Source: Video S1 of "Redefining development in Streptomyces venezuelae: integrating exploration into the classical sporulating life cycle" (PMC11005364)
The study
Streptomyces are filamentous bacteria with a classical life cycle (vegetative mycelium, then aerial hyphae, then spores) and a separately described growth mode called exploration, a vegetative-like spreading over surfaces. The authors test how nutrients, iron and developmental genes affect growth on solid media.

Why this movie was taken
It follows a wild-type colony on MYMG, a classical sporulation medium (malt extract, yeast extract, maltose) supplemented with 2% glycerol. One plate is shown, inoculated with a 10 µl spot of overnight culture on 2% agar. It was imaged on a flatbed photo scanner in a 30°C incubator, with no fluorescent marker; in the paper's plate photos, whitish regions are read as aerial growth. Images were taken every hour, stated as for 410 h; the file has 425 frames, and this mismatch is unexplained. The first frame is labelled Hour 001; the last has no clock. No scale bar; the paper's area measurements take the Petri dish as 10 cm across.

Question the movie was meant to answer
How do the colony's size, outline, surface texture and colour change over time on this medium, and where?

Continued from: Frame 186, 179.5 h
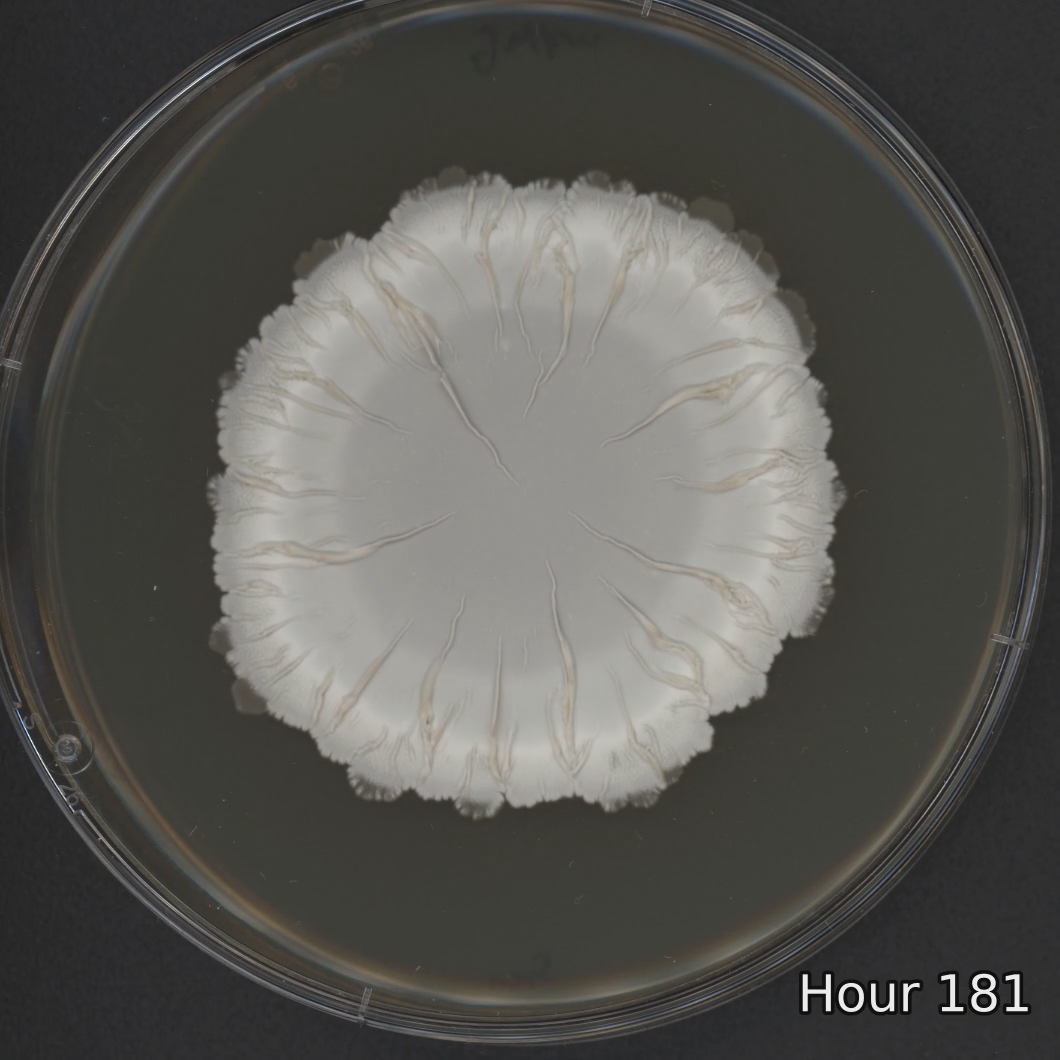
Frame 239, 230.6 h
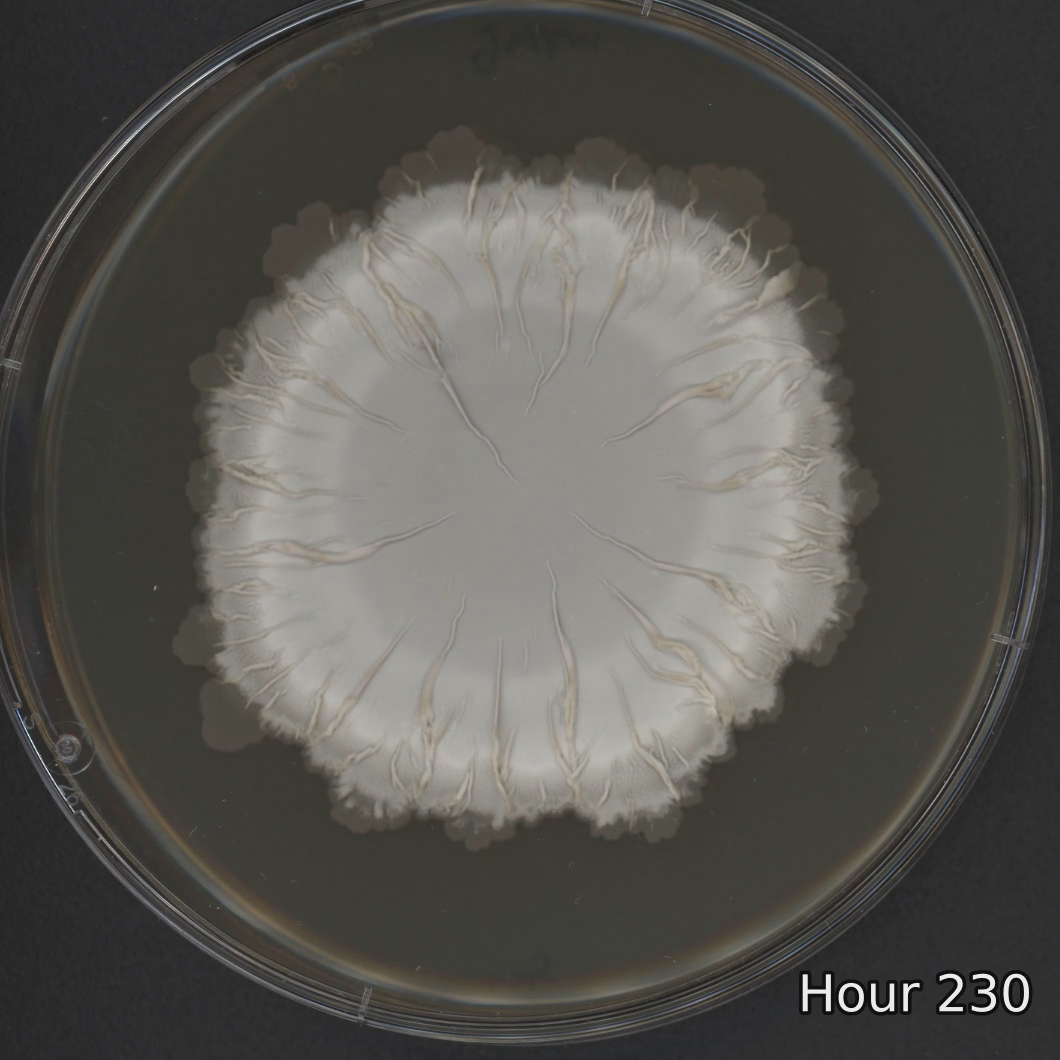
The colony now separates its two programmes: aerial development nearly stalls from about Hour 200 while vegetative-looking mycelium carries on past it. The white front gains only about 1-2 mm on the flanks and almost nothing elsewhere, and its margin becomes feathery. Meanwhile, the lobes that had escaped whitening enlarge into thin, rounded outgrowths. The largest advance 3-4 mm, roughly 0.06-0.08 mm/h, and small new lobes emerge at the lower flank.

The lobes do not speed up: along their paths the edge moves no faster than before the stall. What changed is that aerial growth stopped following, so its catch-up was temporary. Something now blocks or delays the aerial programme in new mycelium, which fits poorly with depletion at the front simply driving it.

The lobes' pace is close to the roughly 0.09 mm/h of explorer cells [PMC5207766], well above tip extension alone, so exploration is plausible. In other work it is linked to low glucose, rising pH and scarce iron, and low iron may itself hold back aerial growth [PMC6401478]; neither pH nor iron is visible here, nor is genotype, so non-differentiating variants remain possible. Some cream folds now reach into the lobes, so the spreading mycelium probably still buckles.

The grey disc stays fixed while the bright ring dulls slightly, suggesting slow further maturation.

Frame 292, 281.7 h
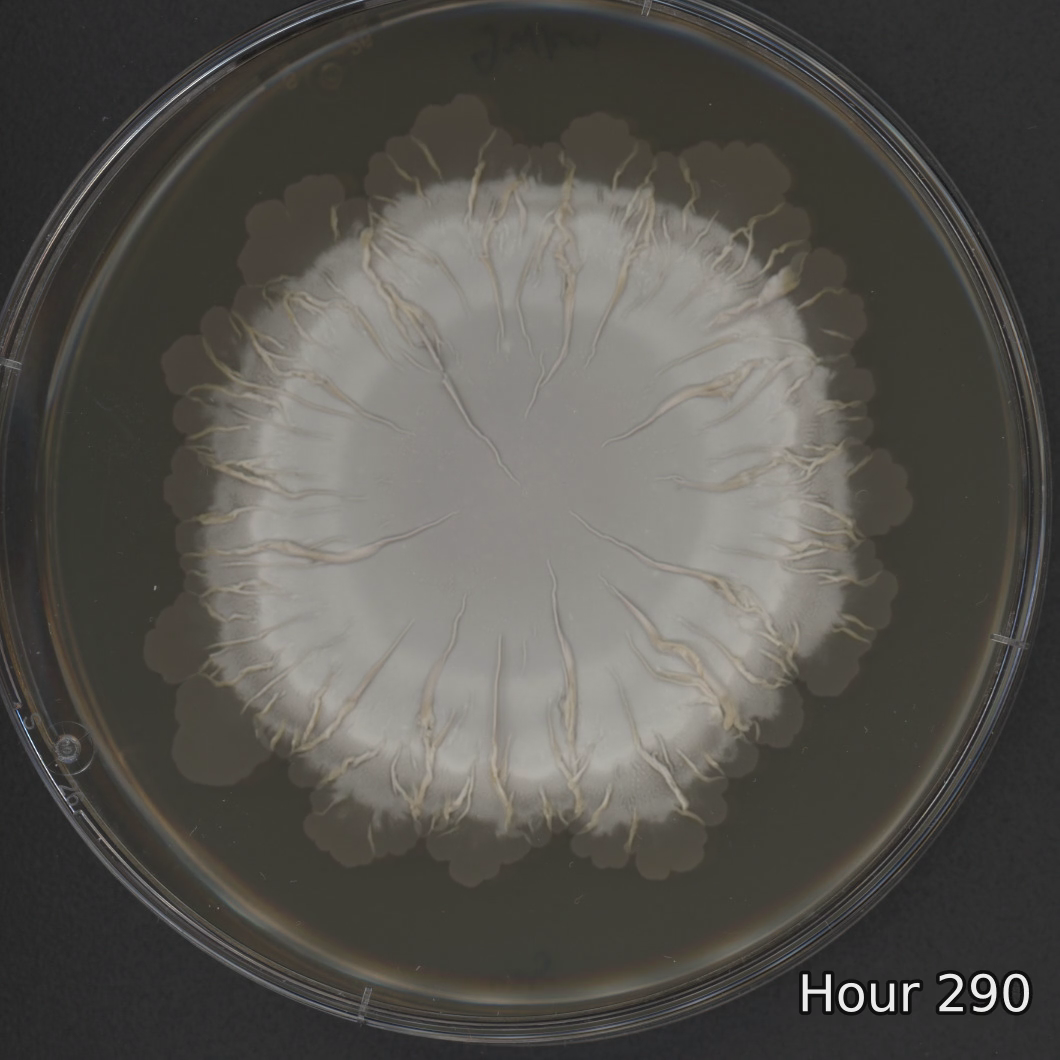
The colony now grows outward almost entirely as non-whitening mycelium, while its aerial front has stopped. Lobes gain about 3-4 mm, a fairly steady 0.05-0.07 mm/h. They widen, and new ones emerge along the lower right flank, forming a nearly complete scalloped skirt.

The oldest parts of many lobes have stayed bare for more than 50 h, while most mycelium formed between about Hours 80 and 190 whitened within 10-25 h. Aerial growth is thus held back here, and an exploration-like state becomes more plausible. But mycelium from the colony's first day also waited about 50-70 h before whitening, so a long delay alone is not a new behaviour. Several separate origins argue against one mutant sector, but repeated variants remain possible.

Aerial cover even recedes locally: the late, sparse outer belt dulls and becomes patchy, most clearly on the left, leaving a sharper bright ring inside. Those hyphae may be collapsing, getting wet or being overgrown; spore pigmentation could dull them but explains the lost cover less well.

Cream folds lengthen into the lobes and yellow, so spreading mycelium probably still buckles. The grey disc's boundary stays fixed, as if set earlier.

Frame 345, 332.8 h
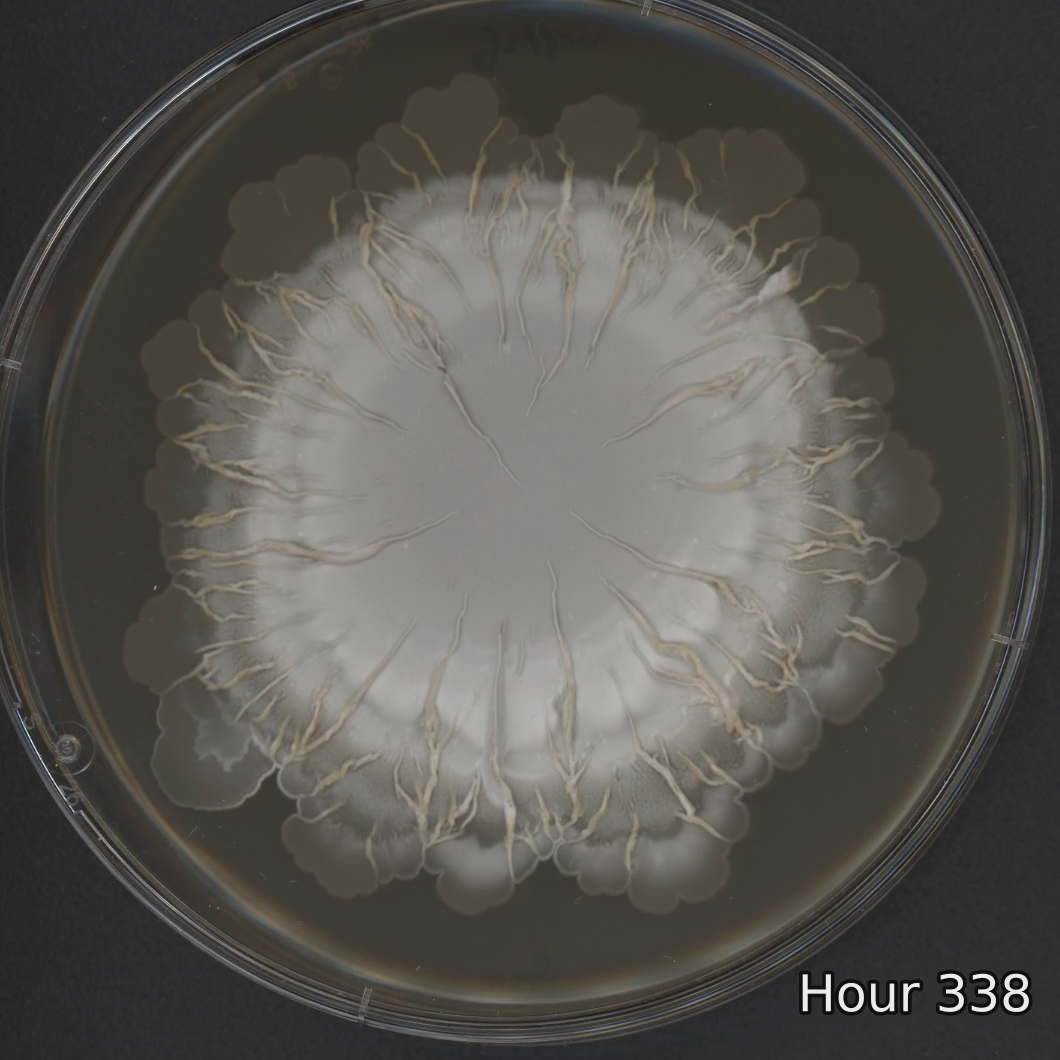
The colony's bare lobes begin to differentiate on the lower and right flanks, where whitening appears faintly around Hour 314 and strengthens by Hour 338. This probably means late aerial growth. It starts as separate patches inside the lobes, mostly leaving a thin bare margin outside and darker mycelium between them and the old aerial front. The old front therefore did not simply restart; each lobe seems to cross its own threshold.

Upper and left lobes stay largely bare, yet nearly all lobes still spread by about 2–2.7 mm, slightly slower at 0.04–0.06 mm/h. Correction: these whitening lobes are not permanently aerial-defective variants; an exploration-like phase or delayed differentiation fits better.

The old ring and nearby grey mycelium also brighten unevenly on the lower right, so the disc's boundary is no longer fixed there. That shared side suggests local drying or nutrient change, perhaps with renewed aerial growth over old mycelium, though condensation could contribute. The sparse outer belt keeps thinning between these white areas.

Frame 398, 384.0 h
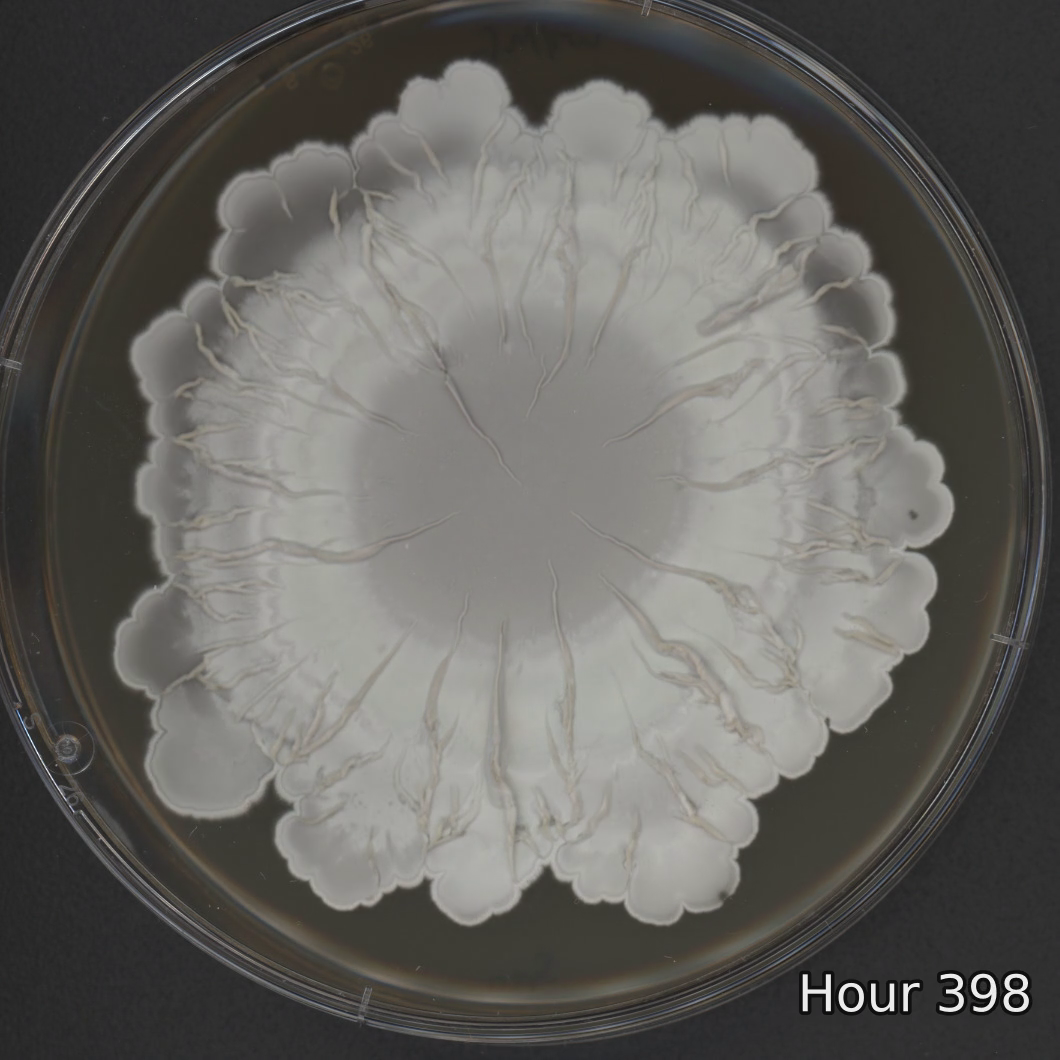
The colony now differentiates almost everywhere: aerial growth, begun in the lower and right lobes, spreads over nearly all the remaining bare mycelium in about two days. In the upper half the old colony responds first: its thinned outer belt whitens at about Hour 370-378. Thin white rims then outline the upper lobes by about Hour 378, and their interiors fill inward over the next 5-20 h, leaving the zone beside the old front bare longest. There the youngest mycelium converts before older lobe mycelium. The lower and right lobes run differently, having whitened inside before their margins, and their old belt is among the last to whiten. Age alone therefore cannot set the timing. Drying or nutrient loss at exposed edges is plausible; the near-synchrony around the upper half also suggests a shared plate-wide signal.

Spread slows to roughly 0.02 mm/h, least while the lobes whiten, perhaps as resources shift into aerial hyphae, as at the first whitening. The bare outgrowths were therefore a long delay in differentiation, not a stable state.

The ring and cream folds brighten too while the bare agar browns and darkens, so this is not an exposure change. The agar may be gaining a diffusible brown product or drying; the scan cannot say. New aerial hyphae probably grow over older, possibly pigmented mycelium. The grey disc persists at about 31-33 mm. Two small dark spots on lobes may be exuded droplets or bare patches.

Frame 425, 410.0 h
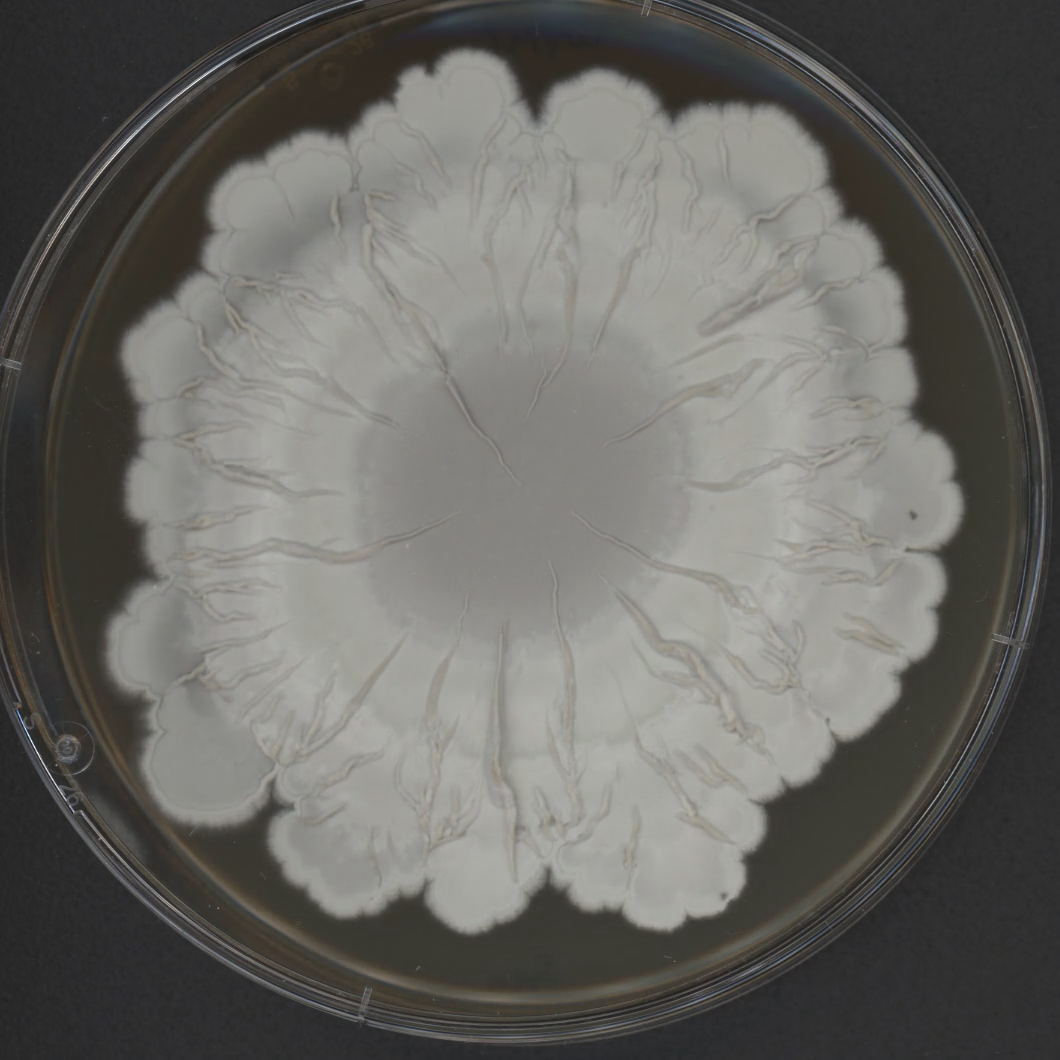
The colony finishes the interval almost wholly covered in aerial growth, and it is still spreading. Whitening fills the lobes inward, so the bare zone beside the old aerial front shrinks to faint grey patches, mostly in the upper-left and lower-left lobes. Here conversion does run from the exposed margin inward.

The edge also changes character. It gains about 0.7–1.3 mm (0.03–0.05 mm/h), to roughly 80 mm across, and the new growth is a white, feathery fringe outside the lobes' former smooth outline, which stays visible as a line, with no visible bare rim. Either hyphae now differentiate almost as soon as they reach fresh agar, or aerial hyphae creep outward themselves; the scan cannot resolve which. Spread did not keep slowing as aerial cover rose, which weakens the idea that the two compete for resources.

The grey disc's border turns ragged and pales slightly inward, probably renewed aerial growth over old mycelium. Folds stay anchored, and the bare agar keeps browning. On this medium the colony spread faster than tip extension explains both before its first aerial growth and during the lobe phase, and it differentiated in two rounds. Exploration-like spread and aerial development therefore seem to overlap in one colony, rather than being strict alternatives.

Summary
*Streptomyces venezuelae* feeds through a vegetative mycelium; other work shows that Bld and Whi regulators then direct aerial growth and sporulation. Times here are clock hours, counting one hour per frame between the 12-hour stamps.

The founding film (5–6 mm, Hour 001) first rebuilt hyphal density, then spread to about 24 mm by Hour 55 as a flat mycelium. It reached 0.25–0.3 mm/h, about thirty times reported tip extension and faster than reported explorer cells (about 0.09 mm/h) [PMC5207766]. Folds appeared from about Hour 62. Aerial growth followed at Hour 70–74, almost at once across the centre, and edge speed halved by about Hour 80. Whitening then gained on the edge (about 45 mm at Hour 108). A grey, probably sporulating disc was sharply bounded by about Hour 125. Whitening almost caught the edge by about Hour 186 (59–60 mm) and stalled at about Hour 200. The edge did not speed up; bare lobes simply continued without aerial growth following, forming a non-whitening skirt by Hour 292 (about 70 mm). From about Hour 320 the lobes whitened, the lower and right flanks first, and the colony ended almost wholly covered at about 80 mm. Aerial differentiation thus came in two rounds. Exploration-like spreading preceded the first and separated the two; what held aerial growth back remains unseen.

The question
The movie answers the descriptive question clearly for this plate. Size rises from about 5.5 to about 80 mm, fastest near Hour 65. The outline goes from smooth disc to scalloped edge (Hour 97), separate lobes (Hours 181–290), then feathery white lobes (last frame). Texture changes from flat film to radially folded mycelium. Colour changes from pale to white centrally (Hour 73–97), then to a grey centre with a white surround (by about Hour 125), bare outer lobes (Hour 290), and late white cover, while the bare agar slowly browns.

It only partly answers what these states are: spores, aerial hyphae and true exploration are inferred. One plate shows no variability, and there is no *S. venezuelae* plate without glycerol in the movies. In the companion movie, *S. lividans* stays a compact white colony on MYM (about 32 mm) but spreads as bare, veined lobes on MYMG (about 63 mm), which fits glycerol promoting spread. The clock adds 12 h every 12 frames and passes Hour 410, so the file probably covers about 425 h.

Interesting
1. The late whitening runs in opposite directions: upper lobes whiten from the margin inward, lower and right lobes from inside outward. The old belt whitens early in the upper half but late below. No single age rule explains this; local drying, or a plate-wide signal read against local state, could. The pattern is clear; the cause is a guess. Test with controlled humidity, pH and iron indicators, and a *whi* or chaplin reporter. Replating lobe cells would test for variants.

2. The grey disc stays near 31–34 mm from about Hour 125 to the end, and its border matches the colony's edge at about Hour 73, when whitening began and fast spread ended. Mycelium inside may have formed under richer conditions and committed to sporulation, while mycelium outside matures poorly. I am confident of the boundary and the match, moderately of sporulation; the match could be coincidence on one plate. Test by microscopy and heat-resistant spore counts across it, and by shifting the time of first whitening.

3. Folds form before any whitening, keep their inner ends fixed, and many crests stay cream long after flat neighbours whiten. Lifting off the agar may change water or nutrient supply and delay aerial growth. The association is fairly sure, the cause weak. Test by sectioning folds, or by varying agar stiffness and adhesion.

